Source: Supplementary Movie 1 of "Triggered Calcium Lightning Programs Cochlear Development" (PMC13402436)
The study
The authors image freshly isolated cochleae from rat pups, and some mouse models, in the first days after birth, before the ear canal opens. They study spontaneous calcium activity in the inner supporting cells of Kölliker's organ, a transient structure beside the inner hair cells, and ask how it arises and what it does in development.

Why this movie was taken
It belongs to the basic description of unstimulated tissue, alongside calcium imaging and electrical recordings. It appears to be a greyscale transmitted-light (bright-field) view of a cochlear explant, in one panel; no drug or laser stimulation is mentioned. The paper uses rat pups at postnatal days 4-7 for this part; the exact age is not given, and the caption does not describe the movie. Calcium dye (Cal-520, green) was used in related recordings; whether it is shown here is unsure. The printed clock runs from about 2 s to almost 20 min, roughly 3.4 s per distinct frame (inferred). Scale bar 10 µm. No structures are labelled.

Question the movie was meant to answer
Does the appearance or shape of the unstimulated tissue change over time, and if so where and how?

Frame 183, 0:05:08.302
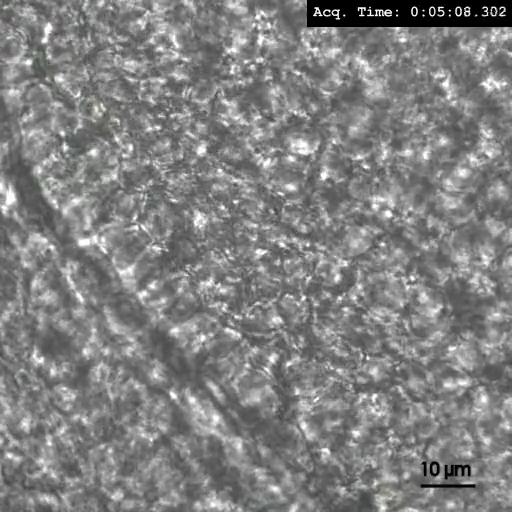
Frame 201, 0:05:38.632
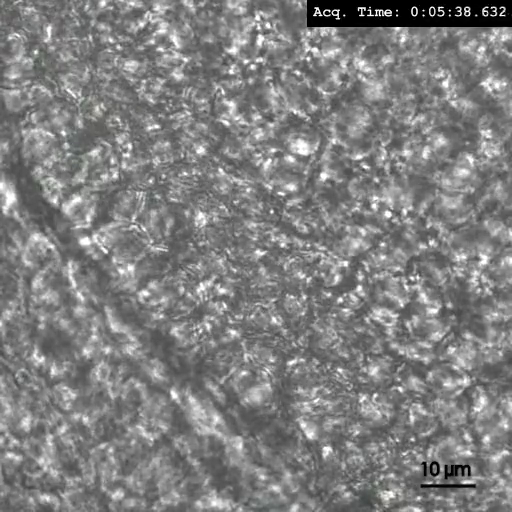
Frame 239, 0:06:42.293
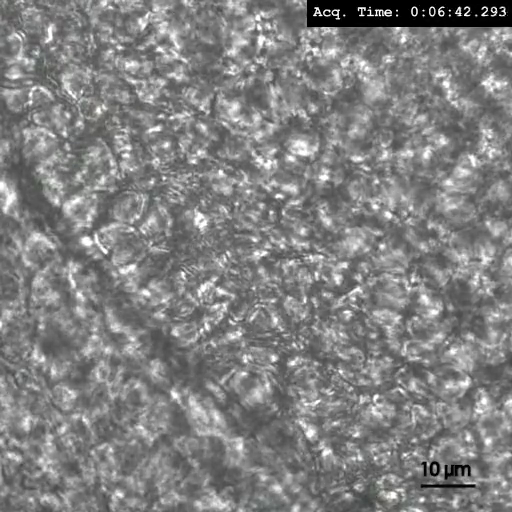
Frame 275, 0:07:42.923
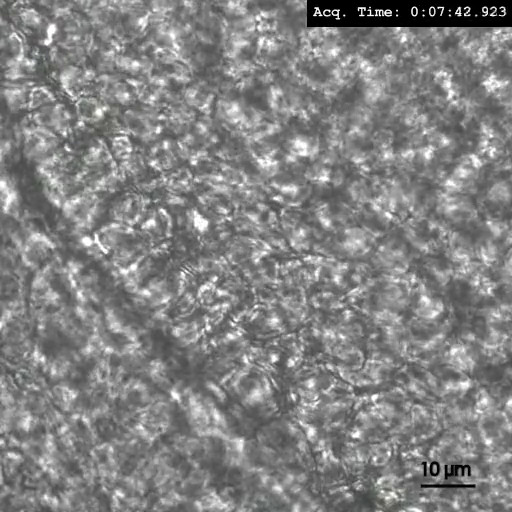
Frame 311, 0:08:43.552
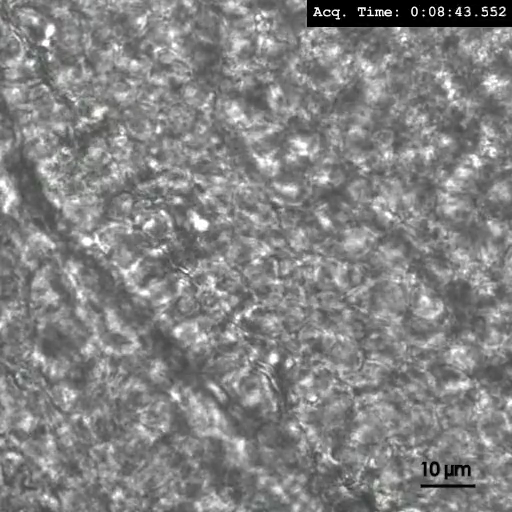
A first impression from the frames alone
Two-stage shape change: fine fragmentation inside cell profiles first, distinct clefts between cells later. Seen: within one view at 5:05 and 14:51, fine dark and bright lines break up cell interiors as well as borders. Over the next 20-60 s or more they coarsen into smoother profiles separated by fewer, longer borders. Inference: an early surface or cytoplasmic distortion may precede mechanical separation of whole cells, so fluid loss and cleft opening could have different kinetics. Fine texture could also be scattering from clefts above or below the focal plane.

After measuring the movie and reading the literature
Ear cells roughen in one step, then recover
Patches of supporting cells in the newborn rat cochlea suddenly take on a rough, high-contrast look that fades over minutes, but fine and coarse detail appear within about two seconds of each other, so the film does not show a wrinkling stage 20-60 s before gaps open between cells.

Before hearing begins, inner supporting cells of Kölliker's organ periodically lose ions and water and shrink, called crenation. The first reader proposed two stages: fine fragmentation inside cells, then, 20-60 s later, clefts between cells. The decisive tests (z-stack, membrane label, TMEM16A block) cannot be run on this single-plane, unlabelled movie. What can be tested is timing.

The events are real. At 5:05 and 14:51 the central tissue roughens within two or three decoded frames, and finest-band power rises about 1.6-1.7-fold, while lower-left tissue stays within about 5% at onset. Drift at onset is at most 0.25 px, so a stage or focus jump is unlikely.

The claimed order is not seen. After registration and subtraction of the pre-event image, coarse detail reached half-maximum 20 s or more after fine detail in 0 of 183 tiles across six events, and 10 s or more in 2 of 183. An artificial 10 s delay, run in three of the six events, was recovered as 10-11 s.

Several measurements lean the other way. At 1:29 and 5:05 fine detail leads by about 1 s, less than the sampling interval but statistically clear. In those events the coarse share of power also grows over 20-47 s. At 14:51, the other named event, the lag is 0.01 s and the coarse share falls. A one- to two-second precursor in some events is therefore open. Growing motion of the tissue could produce the same lead; I did not simulate it.

Dark lines do become somewhat longer at a fixed threshold, at 100-140 s for 5:05 and 15-30 s for 14:51, but when the threshold follows contrast the trend nearly disappears. The fine pattern holds for 20 s (correlation 0.96-0.97), then changes over one to two minutes. Return toward the starting image is clear after 14:51 and 1:29 but not after 5:05.

The best explanation is ordinary crenation with one onset at this time resolution, followed by slow re-swelling, seen through thick tissue. Volume loss and clefts are inferred. How much fine texture is light from clefts out of focus is unknown. The result covers one cochlea; the paper's other three movies are fluorescence only.

The source paper describes this movie as periodic inflation and contraction, consistent with earlier reports. Its figure images could not be opened, so Supplementary Figure 1 is known only from its legend. The nearest paper opened already describes crenation following a rapid potassium rise, with recovery over minutes. All that is left as new is a negative timing result.

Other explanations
1) Two biological stages, membrane ruffling before cleft opening. FOR: fine lead of 0.9-1.2 s at 1:29 and 5:05, coarse/fine ratio rising in 2 of 6 events. AGAINST: no 20 s lag in 183 tiles at half-maximum, 14:51 lag 0.01 s, ridge joining nearly vanishes with adaptive threshold. About 5% at 20-60 s; a precursor near or below the 3.4 s sampling interval is untested.
2) Fine texture is out-of-focus diffraction from clefts at other depths. FOR: bands near the optical resolution limit, thick tissue, fringe-like lines. AGAINST: nothing decisive; no z-stack. Compatible with the best explanation; about 50% that it is a large part.
3) The small fine lead comes from how power is measured: small shifts saturate fine-band differences before coarse ones, so continued motion raises coarse power later. FOR: motion grows from 0.55 px (frame 181) to 1.65 px (195) at 5:05. AGAINST: not simulated. About 60% as the cause of the lead.
4) Focus jump, stage drift or encoding. FOR: about 4 px drift over 20 min. AGAINST: drift at onset <=0.25 px, quiet patches flat. Under 3%.
5) Local bulging carries other cell planes through focus. FOR: local flow, changing outlines. AGAINST: not testable in one plane. About 10% as main cause.

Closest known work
Nearest, opened: PMC7015667 (Babola 2020). Same: supporting-cell crenation seen by intrinsic optical imaging; P2RY1 agonist gives a rapid extracellular K+ rise, then crenation, with K+ below baseline after a few seconds and recovery over minutes; no crenation without TMEM16A. Differs: stages defined by K+ current, no spatial scale of texture. 
PMC8871368 (opened): DIC time-lapse of spontaneous volume changes, almost absent in Ano1 knockout; area and frequency only. 
PMC10298803 (opened): crenations by difference movies, smaller area without connexin 26. 
PMC13237392 (opened): review; shrinkage expands extracellular volume. 
Left as new: only the negative timing measurement (no 20 s separation of texture scales). Tritsch 2007 and Wang 2015 were not read; PMC4651010, a guess for Wang 2015, was not in the open collection.

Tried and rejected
Absolute band power seemed to show coarse power rising late at 5:05, but static pre-event structure contaminates it; baseline-subtracted power was used instead. Fixed-threshold ridge counts suggested fewer, longer lines; adaptive thresholding removed most of it. My first draft said all bands rise together in 6 of 6 events; registered tile tests in all six narrowed this to 'no 20 s lag', since a 1-2 s fine lead exists in two. I also dropped a general claim of reversibility, because the 5:05 image correlation does not recover. Cells were not segmented: outlines are ambiguous. Literature searches found no two-stage texture report.

